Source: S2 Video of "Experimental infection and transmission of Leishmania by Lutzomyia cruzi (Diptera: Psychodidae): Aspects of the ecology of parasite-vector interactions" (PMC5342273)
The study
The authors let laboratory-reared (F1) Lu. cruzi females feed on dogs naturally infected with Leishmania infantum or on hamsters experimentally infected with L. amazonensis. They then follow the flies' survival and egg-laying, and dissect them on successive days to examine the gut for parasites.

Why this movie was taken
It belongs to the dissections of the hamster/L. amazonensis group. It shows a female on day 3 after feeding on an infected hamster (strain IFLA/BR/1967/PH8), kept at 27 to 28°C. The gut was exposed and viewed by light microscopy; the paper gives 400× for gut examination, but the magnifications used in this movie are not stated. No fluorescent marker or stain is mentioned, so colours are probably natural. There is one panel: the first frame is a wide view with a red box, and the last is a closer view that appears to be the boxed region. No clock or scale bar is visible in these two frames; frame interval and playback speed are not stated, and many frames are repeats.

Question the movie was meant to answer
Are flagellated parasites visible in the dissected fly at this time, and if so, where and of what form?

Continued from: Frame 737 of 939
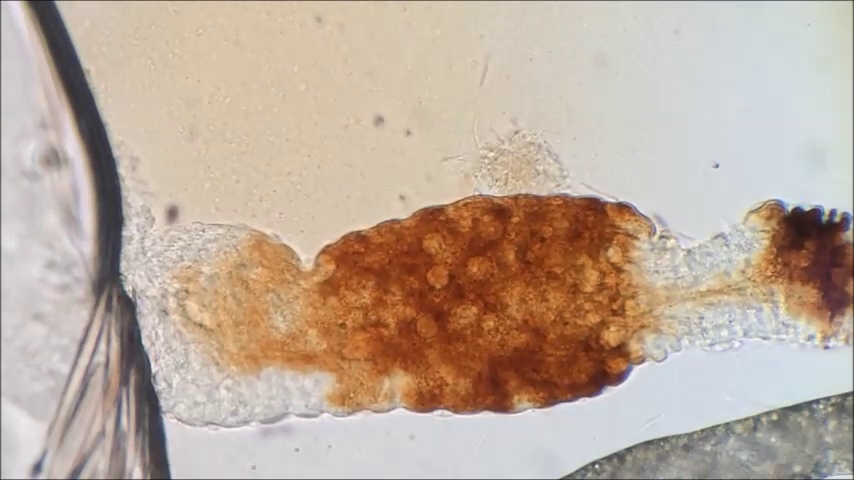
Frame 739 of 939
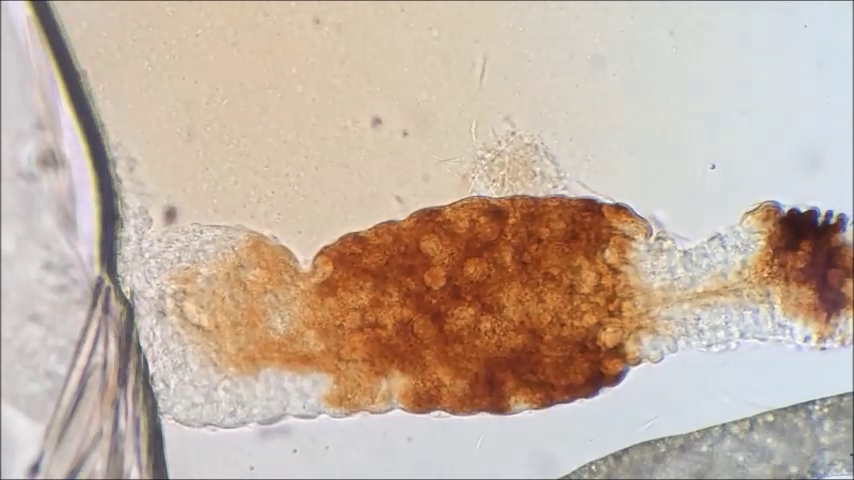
The probable promastigote outside the clump keeps swimming outward at much its usual pace. Over this very short interval that amounts to only about a fifth of a body length relative to the specks, with the body still nearly upright and well separated from the clump. There is no sign of a pause.

The clump stays on the gut wall, and fine threads now stand out around more of its edge, both upright and sideways. The focal plane changed, also altering the look of the scales and rim beyond the pale segment, so this is better evidence that threads project from several sides, as in a rosette, than that they are beating. Loss of threads from the pale-segment side now looks unlikely, since some are visible there again.

The streak at the neck still moves only with the field, and the gut wall and plugs do not contract.

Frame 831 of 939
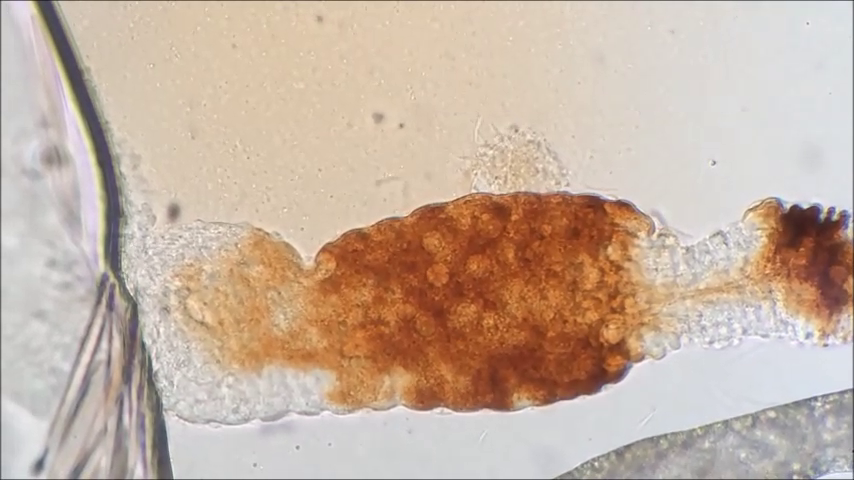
Two probable promastigotes swim away from the clump. The one already outside continues away from the gut, bending as it goes, for about two body lengths relative to the specks, and then crosses the edge of the field. Its outward course again argues against the gut attracting these swimmers.

A second cell then comes from the clump's sideways threads on the side facing the pale segment. A dark, slender projection there waves and blurs, then separates from the fringe and moves nearly two body lengths through the leaked fluid, ending almost horizontal between the clump and the pale segment. Its path begins at the clump's edge, with no earlier swimmer approaching that spot, so the aggregate has probably released another motile cell.

The clump's core remains on the wall with one upright thread still held in place and a few shorter ones, so the core does not break up as these cells depart. The slender bodies below the gut and the streak at the neck shift only with the field. The gut does not contract, and no parasites are identifiable inside.

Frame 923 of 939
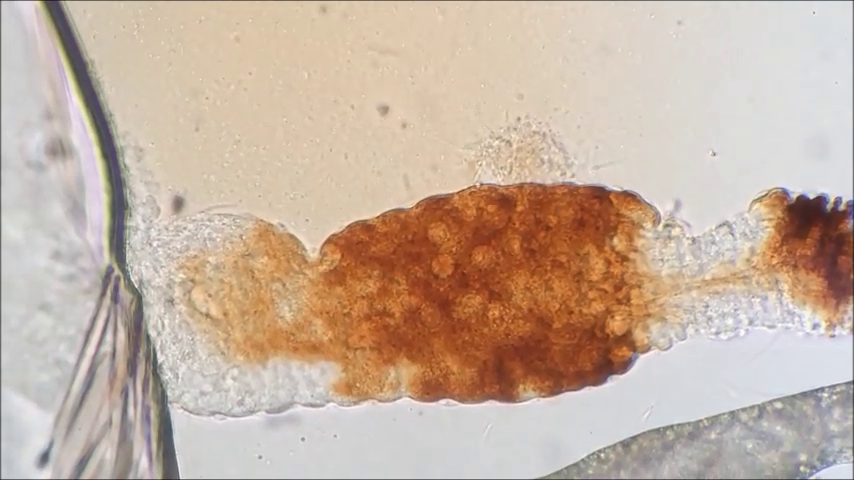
The probable promastigote released from the clump's side swims about six body lengths through the leaked fluid to the outer face of the pale gut segment. Its slender body can be followed throughout, tilting back and forth and fading at times with focus, while the specks hold their places, so neither drift nor a loose fibre explains it. It ends lying along the segment's edge, with no sign of entry.

Another swimmer enters at the far edge of the field beyond the clump, first heads gutward, then curves around and turns outward again. It covers several body lengths without reaching the gut, which again argues against simple attraction.

The clump's core stays on the wall. On its neck side a slender body reappears several times, thicker near the clump and finer at its free end, lying at different angles. This looks like a held flagellate with body and flagellum both visible, though the detail is faint. A stubby strand on the neck's shoulder flips from lying along the wall to standing out and stays there; whether it is a sprung tissue fibre or something living is unclear. Gut wall and plugs do not contract.

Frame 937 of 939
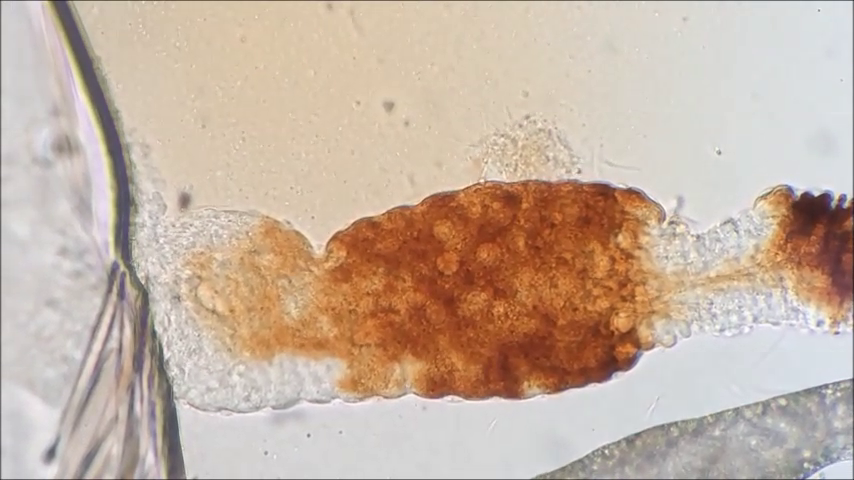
The probable promastigote beside the pale gut segment slows and settles along the outer wall. Allowing for the shift shared with the neighbouring dark speck, it gains about a third of a body length, then stops close to that speck, lying flatter and less bowed. Because it swam here from the clump, a pause against tissue is more likely than a relaxing fibre.

The swimmer farther out keeps turning away from the gut and reaches the edge of the view. The clump's core stays on the wall, and on its neck side a slender body swings outward and back again, with its thicker end staying near the clump and its fine end free. This is the clearest sign of beating by a held cell, and the fine end is probably a flagellum. Gut wall, neck and plugs show no contraction.

Overall, the movie supports living, probably promastigote-form parasites in this day-3 fly, from sustained swimming and a rosette-like aggregate that appears to release cells. They are seen only outside the gut, and their flagella are at best faintly visible, so neither their species nor their original gut location is established.

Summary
In this day-3 fly, the midgut still holds a large, dark blood meal that is paler and broken up at one end (frame 211). In other sand flies, ingested amastigotes become flagellated promastigotes in such a meal; about 48–72 hours later, strongly motile long forms develop and then escape the peritrophic matrix [PMC3533922]. The closer view (from 421) shows a threaded clump against the outside of a plugged gut segment, probably anterior midgut. Five slender bodies swim past specks that hold their places. The first heads gutward, slows, then speeds up (421–about 505). The second swims steadily to the narrowed neck and stalls there, rocking (about 461–737). A third emerges from the clump and leaves the field (about 715–763). A fourth leaves the clump's side and swims about six body lengths to the pale segment's outer wall (about 803–937). A fifth curves in toward the gut and out again (about 871–937). The gut shows no contraction. Frame intervals are unknown, so speeds cannot be given.

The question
Partly. Living, slender, motile bodies are visible, and sustained swimming with alternating bends makes promastigotes the best reading. Similar slender bodies, some radiating in clusters, crowd the fluid in the study's day-5 *L. amazonensis* movie, which agrees but is not proof. The clump's radiating projections, clearest around 627–639, suggest a rosette of elongated forms. Flagella are only hinted at: faint marks ahead of the second swimmer (665–679), and a held body beside the clump with a thicker base and a fine, sweeping free end (845–855, 919–937). No particular promastigote stage is shown, and nothing here identifies *L. amazonensis*. All the swimmers lie in fluid outside the gut, some of it tinted, probably spilled during dissection. I identified none in the lumen, where dense contents could hide them. The movie therefore supports live parasites in the dissected fly, but not their original gut location, attachment or forward migration.

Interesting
1. The clump keeps a fixed core while its fringe rearranges, and two swimmers can be traced back to its edge (about 715–725 and 801–807), with no cell seen approaching either spot first. It could be a rosette that sheds free cells. I am fairly confident that it is a living aggregate and moderately confident of shedding. High-speed phase contrast, kinetoplast staining and *Leishmania* PCR on a picked clump would test this.

2. Swimmers differ in pace and course: one slows and speeds up, one is steady, one curves, and they head both toward and away from the gut. In cultured *L. mexicana*, procyclic promastigotes swim along meandering helical paths while metacyclics run and tumble [PMC8238501]. The alternating tilts here could be such a helix seen side-on. Confidence is high for variable motility but low for undirected searching, with so few cells. Timed tracking of many cells near gut tissue and near inert beads would test attraction.

3. The meal is paler at one end, and brown plugs containing rounded bodies fill the probable anterior tube. Local matrix breakdown could open a forward route, or dissection may have displaced the contents; confidence is low. Sections of intact flies fixed on days 2–4, stained for chitin and parasites, would distinguish these and show what the rounded bodies are.

